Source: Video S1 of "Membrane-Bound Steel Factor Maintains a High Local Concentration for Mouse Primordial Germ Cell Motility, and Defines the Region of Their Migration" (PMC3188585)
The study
The authors culture mouse embryos and film primordial germ cells (PGCs, the precursors of the gametes) to ask what the membrane-bound and soluble forms of the signalling protein Steel factor each do in PGC behaviour. They compare wild-type embryos with Steel-dickie mutants, which make only the soluble form.

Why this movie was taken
It is the wild-type (Steel+/+) reference for the mutant movies. An E7.5 embryo carrying Stella-GFP was cut sagittally in half and one half was cultured on a collagen IV-coated insert at 37°C, with no added Steel factor mentioned. PGCs are green (GFP under the Stella promoter); the paper does not say what other green signal, such as along tissue edges, represents. Single panel, confocal microscope; the grey tissue image looks like transmitted light (not stated). The printed clock runs from 0.000 to 5.901 h over 60 frames, about 6 min apart (the methods say 5 min). Scale bar 100 µm. No structures are labelled in the frames.

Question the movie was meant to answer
How do PGCs behave in a wild-type embryo half over about six hours, in position, movement and arrangement relative to one another?

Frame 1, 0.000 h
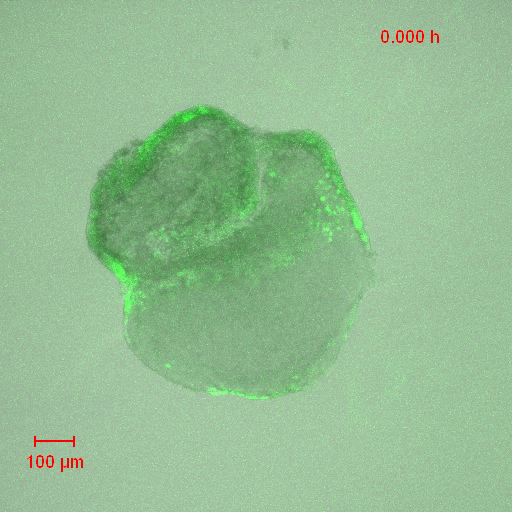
Primordial germ cells (PGCs) are specified in the proximal posterior epiblast. By about E7.5 they lie near the base of the allantois, from which other work shows them moving into the posterior endoderm that will form the hindgut. They carry the receptor Kit, and surrounding somatic cells make its ligand, Steel factor, as a membrane-bound form that acts on contact and a soluble form that can spread. Steel factor is known to support PGC survival, proliferation and motility. This wild-type half makes both forms, so it shows the normal behaviour against which mutants with only soluble factor can be judged.

At the start, the PGCs form a loose group. Roughly two to three dozen Stella-GFP spots, each about 10 µm across and so the size of single cells, occupy a patch about 150 µm long beside one margin of the half. Many sit apart rather than in one compact mass. Their location probably marks the posterior side near the allantois base; the dense lobe opposite is probably extraembryonic and the paler rounded part embryonic, though nothing is labelled. Continuous signal along the tissue edges lacks this single-cell pattern and may be autofluorescence, perhaps from endoderm, so I would not count it as PGCs. One frame cannot show whether the PGCs are moving.

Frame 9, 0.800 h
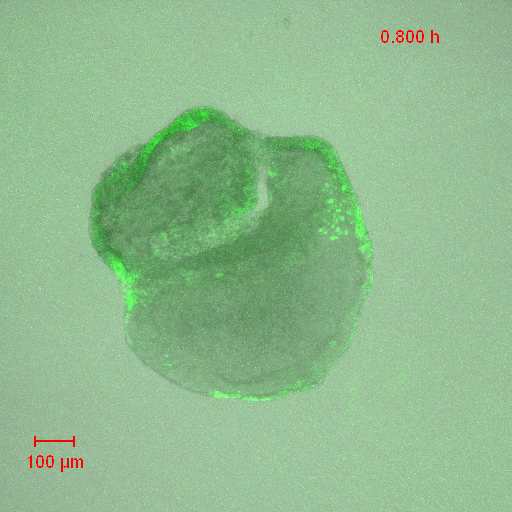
The PGCs are already motile, but over these 48 minutes they rearrange within their patch rather than leave it. Neighbouring Stella-GFP cells change spacing, and some look elongated instead of round. The distal end of the group, away from the presumed allantois base, broadens from a few cells into a wider cluster, while its leading limit barely advances. This fits short-range crawling with frequent turns. Six-minute sampling of such crowded cells makes identities uncertain, and some may simply have entered the focal plane.

The tissue moves too. The interior around the patch shifts about 12 µm toward the nearby margin, so much of the patch's similar shift is probably passive carriage; the changing spacing is better evidence for active movement. Just distal to the PGCs, a sharp, frayed corner of the margin first moves outward, then rounds off and draws back from about 0.5 h. The edge signal, absent there at the start, becomes continuous around the corner by 0.8 h. The outer layer is probably spreading or folding over a raw edge and sealing it, while the half settles and the cleft beside the dense lobe widens slightly. Membrane-bound Steel factor on neighbouring cells could sustain the PGCs' local motility, but this wild-type movie alone cannot test that.

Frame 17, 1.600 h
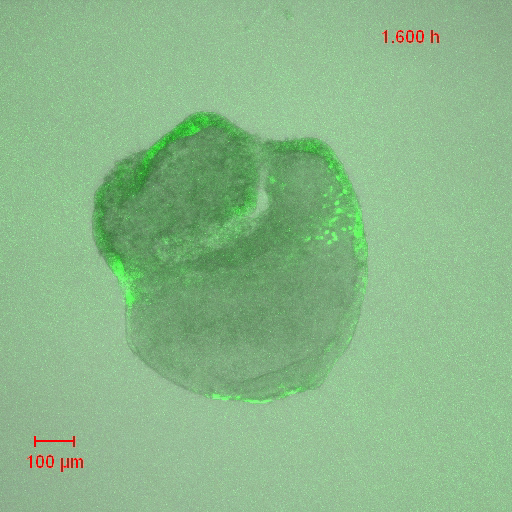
The PGC group now loosens and sends cells outward, so some movement has become exploratory rather than only local. At the distal end, the foremost Stella-GFP cells end about 35–40 µm inward and distal of the previous front, mostly after about 1.3 h, and form a thin row with gaps. The neighbouring margin retreats inward by about 12–15 µm, so the front gains only some 20–25 µm of extra distance from it. The interior tissue around the patch hardly moves inward at all, and the gaps widen, which points to individual crawling. If one cell leads throughout, it briefly moves at about 1 µm/min, but a dim cell entering focus could mimic this.

Most PGCs remain in the patch, with no obvious loss of cells. More spots also become distinct along the margin toward the presumed allantois base, perhaps through refocusing. The margin beside the PGCs flattens further and the cleft narrows, while the outline of the half shrinks by about 3%, so the half is probably compacting. Contact with Steel factor on neighbouring cells could support continued movement and survival, but this is untested here.

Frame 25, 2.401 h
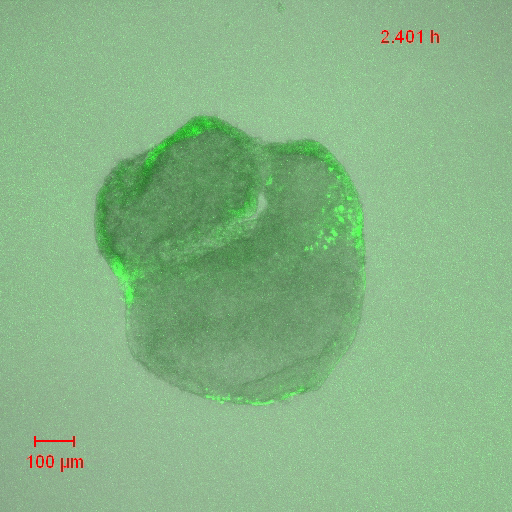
The PGCs stay motile, but their inward spread stalls and the group becomes more uneven. The foremost Stella-GFP cells gain no further distance from the presumed posterior margin. They hold almost still until about 2.1 h, then turn distally and end about 25 µm from where they began. The half as a whole shifts only about 5–10 µm the same way, mostly earlier, so much of the late step is probably active crawling, again near 1 µm/min. The previous note's outward dispersal therefore looks like a brief excursion rather than the start of sustained migration.

Nearer the margin, cells that were separate draw together into a tight clump from about 1.9–2.0 h and remain there, while the distal cells stay looser. PGCs may be adhering to one another, or inward retreat of the margin by 5–10 µm may be crowding them; overlap in depth could exaggerate this. No clear loss of PGCs suggests survival remains good, which fits available Steel factor but does not test its role.

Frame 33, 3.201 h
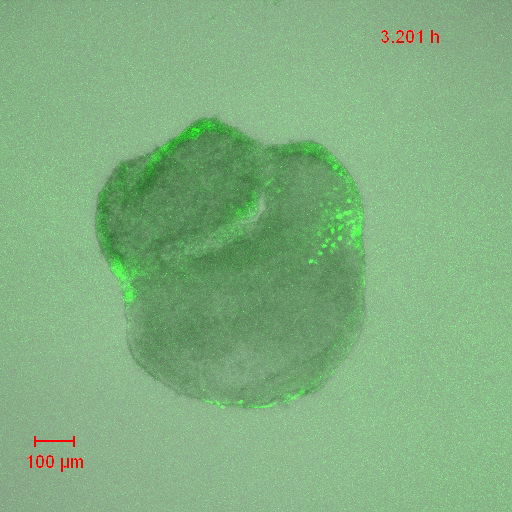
The PGCs at the distal end now make sustained, directional progress, so the turn reported from about 2.1 h was more than a brief wobble. The foremost Stella-GFP cell advances about 35 µm distally and slightly back toward the presumed posterior margin, at a fairly steady 0.7 µm/min. A second PGC travels right beside it all the way, close enough that the two look like one elongated body by about 3.0 h. The half shifts only about 3–8 µm distally, so whole-explant drift explains little of this.

The cells behind this pair also shift distally and spread into a clearer oblique stream of separate cells, while a dense cluster at the margin stays nearly in place. The foremost two advance as a pair and the rest keep their spacing, which suggests crawling with a shared direction, probably guided by the local substrate or signals, though unseen local tissue flow could carry them too. The interior clump loosens, which argues against lasting adhesion there. Fewer spots remain in the proximal interior, through distal movement or defocus rather than demonstrable death. Membrane-bound Steel factor could support this motility, but the movie does not test it.

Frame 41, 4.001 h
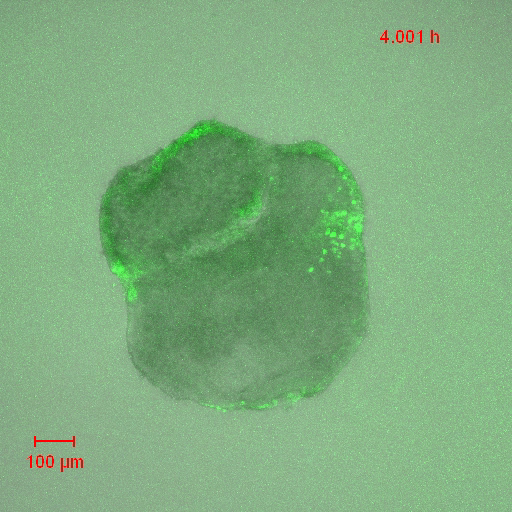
The PGCs keep migrating distally, but they now advance more as individuals than as a stream with one shared heading. The foremost Stella-GFP cell gains about 20 µm, mostly after 3.6 h, averaging 0.4–0.5 µm/min, slower than before. Its close companion separates from it at about 3.3–3.5 h, veers toward the presumed posterior margin at about 1 µm/min and dims, probably sinking out of focus. Parts of the half shift about 5–8 µm toward that margin, which cannot explain neighbours separating, so independent crawling is likely. This weakens my earlier idea of strongly shared guidance or tissue flow.

Most PGCs stay behind, and the loose stream fills in to a compact block that reaches the margin and has a sharp proximal edge, leaving only a few strung-out leaders. The margin beside this block, until now level or convex, begins to dip inward by several micrometres as the margin on either side moves outward. Adhesion between PGCs could pack them, or local folding of the tissue could, and depth overlap could exaggerate it. With no clear loss of cells, the group seems to be surviving while differing in motility; whether local contact with membrane-bound Steel factor underlies that difference is a guess.

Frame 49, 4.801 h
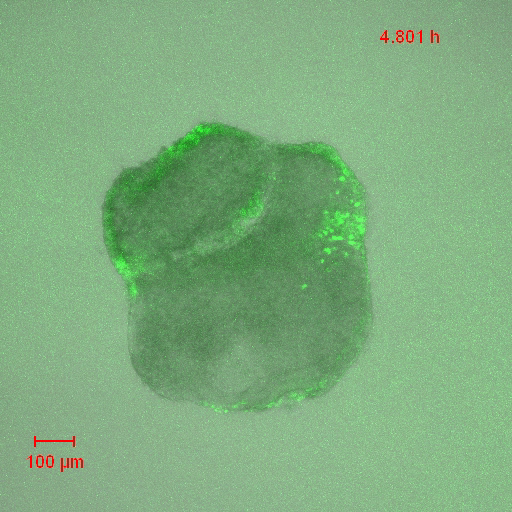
One primordial germ cell now migrates clear of the group while the rest stay behind. The foremost Stella-GFP cell gains about 45 µm distally and away from the presumed posterior margin, reversing its earlier slowdown. It heads partly inward until about 4.3 h, runs distally at roughly 1.2 µm/min until 4.7 h, then loses distal speed as it swings inward again. The half drifts only 3–8 µm, mostly toward that margin, so drift cannot explain the inward component. The cell is elongated and its long axis turns from transverse to distal and back to oblique as it travels, which fits polarised crawling with intermittent turns.

The nearest clear followers barely advance, widening the gap from about 35 to 75–80 µm. This further weakens the idea of a shared tissue flow. Within the main cluster, spacing still changes without net distal progress, so those cells probably remain motile but confined. The dip in the margin beside them deepens slightly, to about 10 µm. Membrane-bound Steel factor or adhesion could help retain them, while the leader differs in guidance or substrate contact; both are guesses. The leader's continued brightness suggests that it remains viable for now despite its isolation in this plane.

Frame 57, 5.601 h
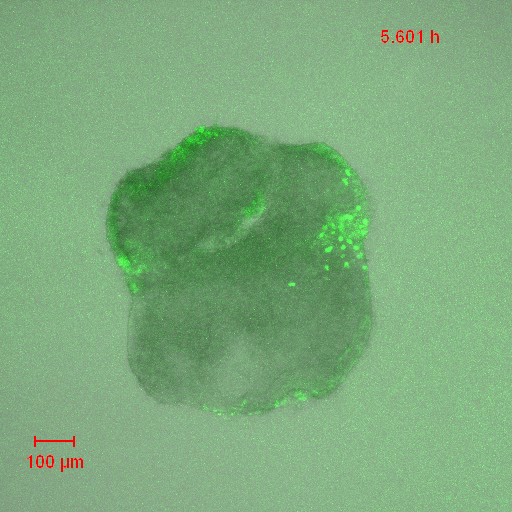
The lone primordial germ cell keeps crawling, but it turns from distal to inward travel. After starting slowly it moves fairly steadily, covering about 30 µm away from the presumed posterior margin at roughly 0.6–0.7 µm/min, with no distal gain. Tissue nearby drifts about 2 µm the opposite way, and outer parts of the half up to 10 µm, so the cell is not being carried. Its elongated shape bends and realigns with the new heading, as expected of a polarised cell redirecting its front. Isolation in this plane has not stopped it, so continuous contact with other PGCs is probably not required for motility, unless some lie out of focus; Steel factor from somatic neighbours may still support it.

The main group remains near the margin, but its distal edge frays into separate cells, some newly distinct along the margin through crawling or refocusing. Its proximal side tightens, leaving a few cells behind. Cells are therefore probably retained loosely rather than locked together. The margin beside the cluster is now clearly indented, by about 15 µm, as the tissue on either side bulges out. This could be local folding, perhaps of the endoderm where other work places the forming hindgut pocket, or simply curling of the cut half. The half as a whole is no longer compacting: its outline has slowly regained its starting area, although the cleft beside the dense lobe keeps shrinking.

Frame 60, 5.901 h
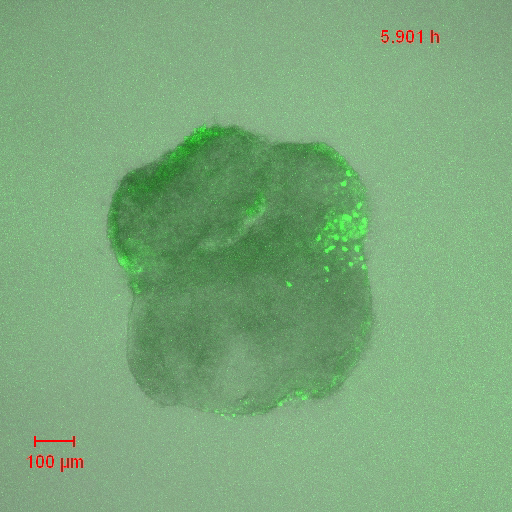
The lone primordial germ cell slows and changes shape but does not stop. It creeps about 7 µm further inward over these 18 minutes (roughly 0.4 µm/min, against 0.6–0.7 before), while the surrounding tissue hardly moves. Its transversely stretched body shortens and then extends obliquely, so it may be repolarising before another turn, though no new heading has followed yet.

The group's outer cells move individually while the half stays almost still, which makes carriage by tissue unlikely. One distal cell probably crosses about 10 µm toward the margin at about 0.6 µm/min as neighbours hold position, and a proximal pair spreads slightly apart. The main cluster stays against the indented margin, still loosely arranged.

Over nearly six hours, this wild-type half shows motile cells that mostly remain grouped, with a rare long-range explorer and no obvious loss of cells. Membrane-bound Steel factor could sustain this motility and survival, but only comparison with the soluble-only mutants can test its role.

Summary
Surrounding somatic cells make Steel factor, and primordial germ cells (PGCs) carry its receptor, Kit. In other work this signal supports their survival, proliferation and motility. In this wild-type half, the PGCs begin as a loose group beside the presumed posterior margin (0.000 h). They change spacing by 0.8 h, while the outer layer seals a raw corner just distal to them, and send a thin row of cells inward by 1.6 h. Inward spread then stalls, and by 3.201 h an oblique stream points distally, led by two cells travelling side by side. That stream does not persist: its leading pair splits at about 3.4 h, and by 4.0–4.8 h most PGCs form a compact block at the margin while one cell has moved well clear. It turns inward by 5.6 h and is still creeping inward, more slowly, at 5.901 h. Its changes of heading, and its movement against tissue drift, fit polarised crawling. The explant shrinks by about 4% until roughly 2 h, regains that area by 5.6 h, and drifts by tens of micrometres throughout, so some of the main group's distal shift is passive. Stella-GFP cells remain plentiful, with no obvious loss.

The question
The movie answers this partly. Wild-type PGCs remain mostly near the presumed posterior margin, but individual cells rearrange and crawl, with readable steps of about 0.4–1.2 µm/min. Their arrangement changes from scattered (0.000 h), to spread inward (1.600 h), to streaming (3.201 h), to a clustered group with loose outer cells (4.801 and 5.901 h). The lone cell travels about 80 µm net between 3.2 and 5.9 h and ends roughly 100 µm from its nearest clear neighbours. Individual tracks in the cluster, exact numbers and movement in depth are not resolved. One explant cannot set the normal range or separate the roles of membrane-bound and soluble Steel factor.

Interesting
1. One PGC keeps moving far from the group while most stay confined, and even its long-time companion turns back toward the margin. It may respond differently to guidance or adhesion, or have met a different substrate. Its isolation is clear in this plane; the cause is a guess, and PGCs out of focus could lie nearby. Three-dimensional tracking across many embryos, with staining for Kit and E-cadherin, would test this.

2. Many PGCs look brighter and larger late on, mostly after about 2.4 h, while the continuous edge signal weakens. Stella expression may be rising as the PGCs mature. I have low confidence, because refocusing or overlap could produce this. Calibrated z-stacks with a constitutive nuclear reporter, and Stella staining at set times, would separate these.

3. The margin beside the PGC cluster changes steadily from a bulge to an indentation about 15 µm deep, crossing over at about 3.2 h, as the PGCs form their compact block. A paler zone also emerges in the distal embryonic part from about 2.4 h and strengthens while the half re-expands. The tissue may be folding, thinning or forming a cavity; in intact embryos the hindgut pocket folds in at the posterior and carries PGCs inside (PMC12998503), but curling of the cut half could look similar. The shape changes are clear; their meaning is uncertain. Membrane-labelled three-dimensional imaging would show the tissue's form, and myosin inhibition would test whether contraction drives the folding and affects PGC clustering.

